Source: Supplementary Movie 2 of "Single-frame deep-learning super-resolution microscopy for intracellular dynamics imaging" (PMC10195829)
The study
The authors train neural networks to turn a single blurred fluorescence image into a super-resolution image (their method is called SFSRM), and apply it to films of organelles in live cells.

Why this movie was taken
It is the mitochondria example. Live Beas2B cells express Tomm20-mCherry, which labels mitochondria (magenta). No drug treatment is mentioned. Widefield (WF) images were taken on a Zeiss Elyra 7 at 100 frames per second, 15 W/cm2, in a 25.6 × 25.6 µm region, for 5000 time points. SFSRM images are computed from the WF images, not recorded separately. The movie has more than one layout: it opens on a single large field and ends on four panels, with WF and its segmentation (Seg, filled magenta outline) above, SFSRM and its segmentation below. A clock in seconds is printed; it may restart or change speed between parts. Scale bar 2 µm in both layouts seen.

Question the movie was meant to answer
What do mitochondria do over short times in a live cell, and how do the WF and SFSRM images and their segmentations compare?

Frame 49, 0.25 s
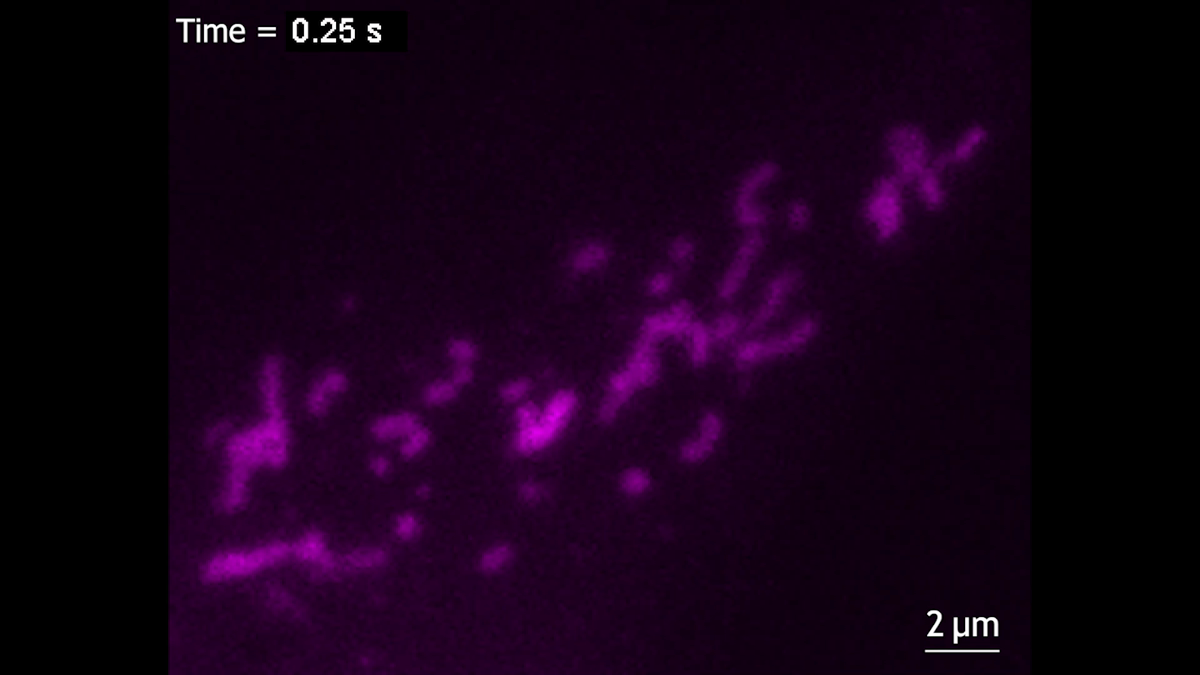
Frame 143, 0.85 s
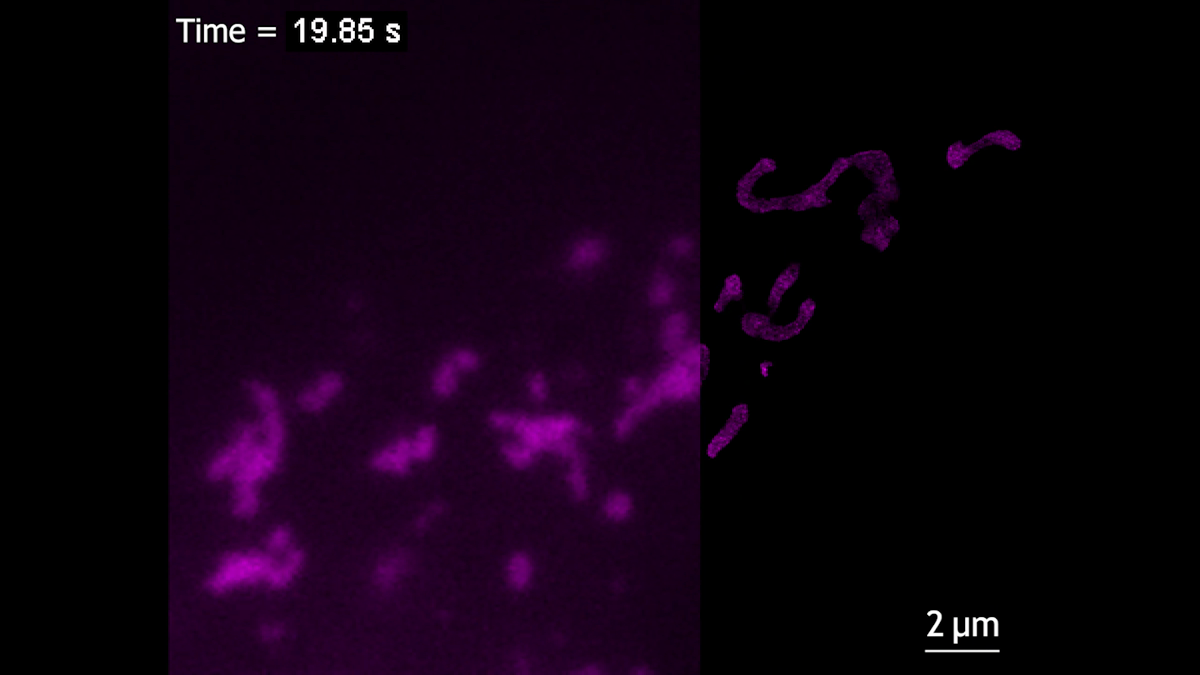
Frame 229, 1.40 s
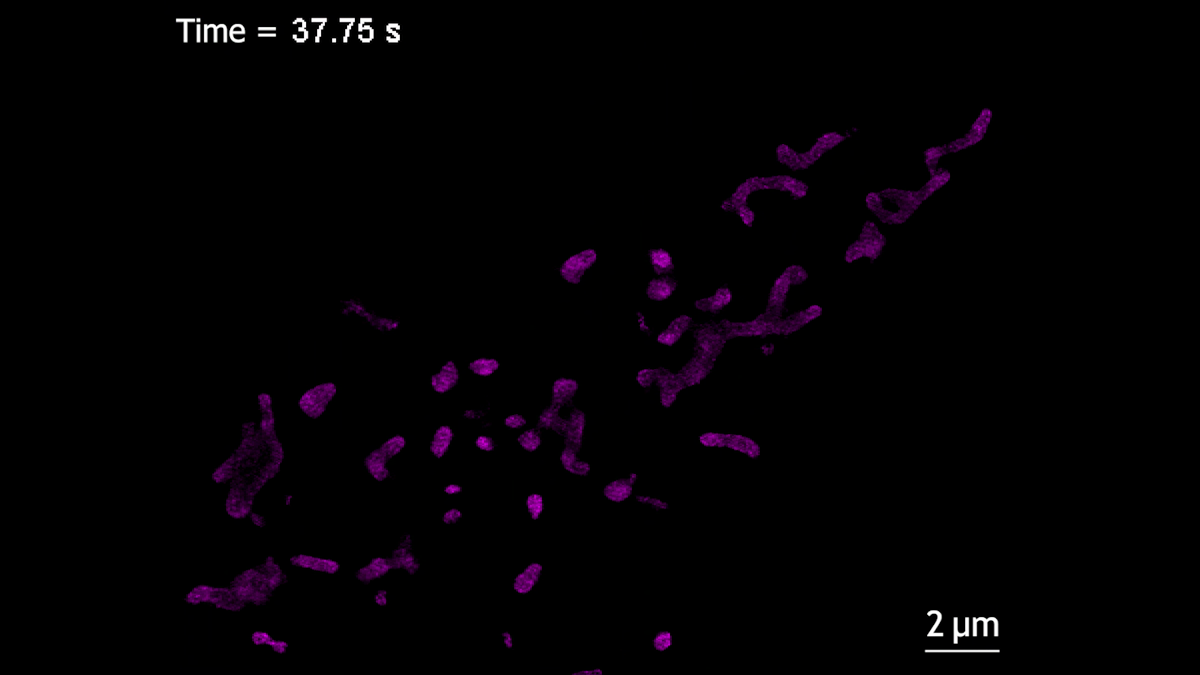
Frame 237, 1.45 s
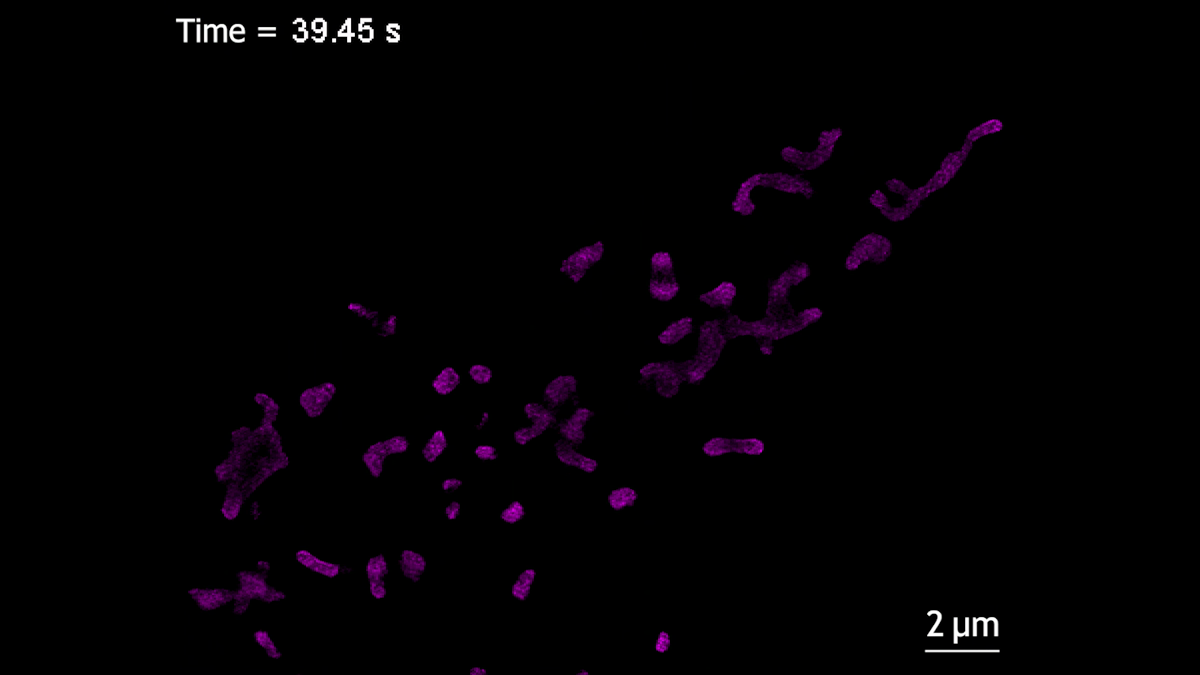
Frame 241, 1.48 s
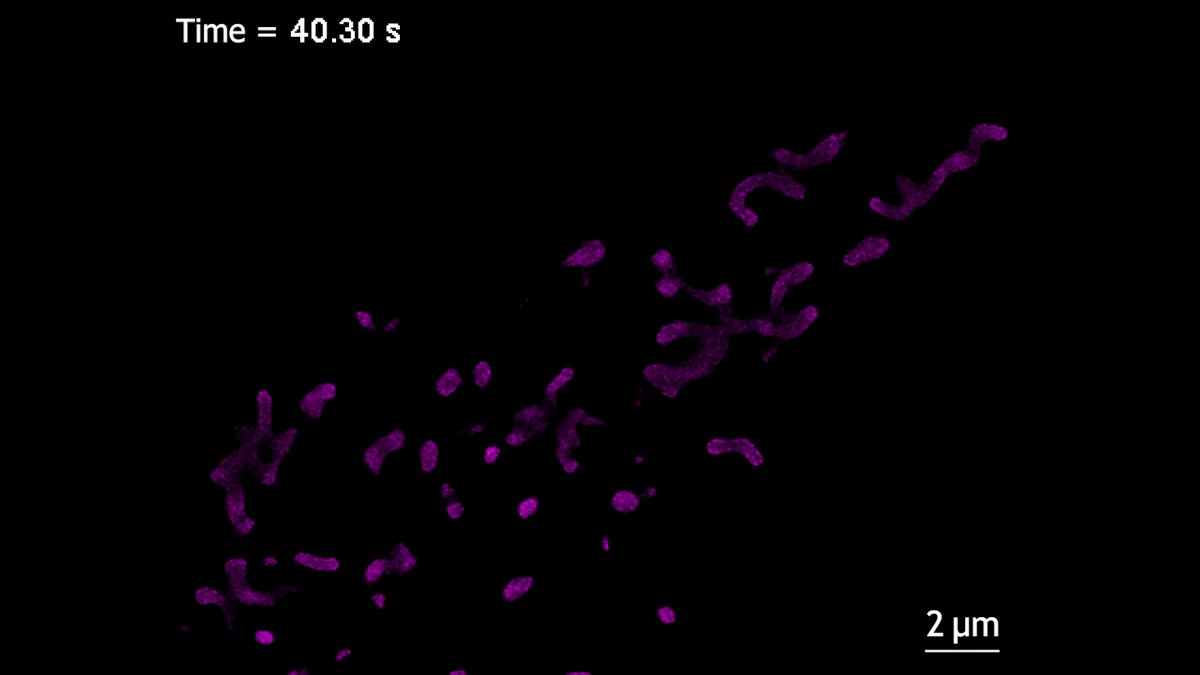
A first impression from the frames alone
An isolated rod turns about 60-65° over the first ~38 s, then its bend reverses direction and reverses back. This rod touches no visible neighbour, so it works as a clean force sensor. It lies steeply at 0.25 s on the clock, at roughly 45° near 20 s and near 25-30° at 31 s, and is about horizontal by 38-39 s, while its centre moves by about 1 µm. It sags slightly one way near 35 s, arches the opposite way from about 40 to 45 s, sags again at 46.5-47.8 s and is nearly straight at 49.85 s. The notes record bending and straightening, but not the slow rotation or the change in the sign of curvature. Inference: transverse forces on the rod's middle or ends switch direction within about a second. Known motor pulling along one track would not by itself reverse a bend; passing organelles, actomyosin fluctuations or buckling and release of an attached microtubule could.

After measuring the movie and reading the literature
A short mitochondrion bends both ways within seconds
One separate, 1.3-micrometre mitochondrion in a living cell repeatedly bends one way, straightens and bends the other way, at its fastest within about a second, and it changes direction mainly in one quick swing rather than by a slow turn.

What pushes the rod was not tested and cannot be here: only mitochondria are labelled, no drug was used, and the movie shows about one image per 0.2 s rather than 100 per second.

What is seen: one mitochondrion, about 1.3 µm long and separate from other labelled ones, was followed through the whole overview. The first reader was right that its bend changes sign and changes back. It sags by 0.31 µm at 36.5 s, is nearly straight at 37 s, arches by up to 0.43 µm at 44.4 s and sags by 0.22 µm at 46.5 s; the return flip takes about 1.2 s. This is far above frame noise. Seven sign changes were counted, four in the SFSRM part and three, weaker, in raw wide-field, so the network did not create the behaviour.

The rotation was described wrongly. The rod wobbles around 30-60 degrees until about 36.5 s, apart from a brief dip at 24 s, then swings from +36 to -29 degrees in 1.7 s, together with a bend flip. That pairing is not a rule: it holds for one of seven reversals, and the general link between swing and bend change is weak.

A bent rod rolling could imitate a flip. In SFSRM the rod is longer when straight (Spearman -0.74), which argues for true bending; the same test is not significant in wide-field (-0.24, p = 0.12), and the contour-length test was uninformative. Partial roll remains possible.

The behaviour is common but not universal. In the ER-mitochondria movie 6 of 8 rods with stable area reverse their bend beyond 100 nm; the selection by eye was not blind. In the main movie one other clean rod stayed straight while turning 90 degrees.

The likeliest account is ordinary active jostling. In frog melanocytes, curvature fluctuations slow when microtubules are partly depolymerised, and mitochondria move sideways with microtubules (PMC10008531). Its apparent persistence length of about 2 µm predicts the bend measured here, about 33 against 30 degrees, so the size is unremarkable. A passive estimate falls short three- to seven-fold, but on assumed stiffness. 'Clean force sensor' is not justified: a comparable rod in Movie 7 lies among moving ER tubules.

The source paper does not report this in the text or in Figs 3, 4, 7 and Supplementary Figs 21-23 and 30; it plots curvature over time only for a microtubule. What is left as new is one signed, single-rod example of a known kind of motion.

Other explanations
1. Reconstruction artefact: about 0.03 for the main reversals. Against: autocorrelation 0.85 over independently reconstructed frames, amplitude about 3-6 times noise, reversals in WF frames. Supplementary Fig. 21 places fixed-cell errors at ambiguous junctions, not along rods; Supplementary Fig. 22a, apparently this same cell rotated, marks most rods as high agreement. For: single-frame values (e.g. frame 285) may be noise, and WF reversals are near the noise.
2. A permanently bent rod rolling, so that its projection flips: about 0.1. Against: in the SFSRM part projected length falls with bend (Spearman -0.74) and the rod is longer at the crossing: 1.14, 1.32, 1.22 µm at frames 265, 269, 271. Not helped by: the same correlation is weak in the WF part (-0.24, p = 0.12), and estimated contour length scatters as much as end-to-end length (SD 0.063 vs 0.069 µm). No z data, so partial roll is not excluded.
3. Passive thermal bending: about 0.15. For: angular wander is diffusion-like and real stiffness is unmeasured. Against: the assumed-stiffness estimate.
4. Buckling and release of an attached microtubule, or passing organelles: subtypes of the best explanation, not distinguishable here.
5. Drift, splice, identity swap: about 0.01; continuous frames, paper drift below 10 nm in 50 s, and a straight rod in the same field.

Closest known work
PMC10008531 (opened), Fernández Casafuz et al., Sci Rep 2023, Xenopus melanocytes. Same: single mitochondria tracked; mean curvature (average of dθ/ds) followed in time by autocorrelation; smile-shaped class; apparent persistence length about 2 µm; sideways co-movement with microtubules; slower fluctuations in nocodazole; actin and vimentin bend and restrain. Differs: cell type, seconds-to-minutes window, population statistics. Left as new: only a signed single-rod example in Beas2B with a flip in about 1.2 s. Its ref. 45, by the same group on mitochondrial shape, was not found in the open collection, so prior report of sign reversal there is not excluded. PMC4790857 (not opened; abstract): microtubules bend by transport toward pinning points, a possible upstream cause.

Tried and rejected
First tracker lost the rod at the wipe and misread the scale bar; discarded, replaced by a wipe-masked tracker checked by overlay. Slow steady rotation rejected by windowed angles. Fixed-bend rolling tested by bend-length correlation: strong in SFSRM, not significant in WF; contour-length test uninformative. Swing-flip coupling tested by circular shift: weak, one event. The earlier Movie 7 count of 17 of 24 included clusters and was replaced by 6 of 8 stable-area rods. Other main-movie tracks with apparent reversals were mostly merging or branched and not counted. Not possible here: 100 Hz trace, microtubule coincidence, nocodazole or myosin inhibition, simultaneous WF and SFSRM of this rod.

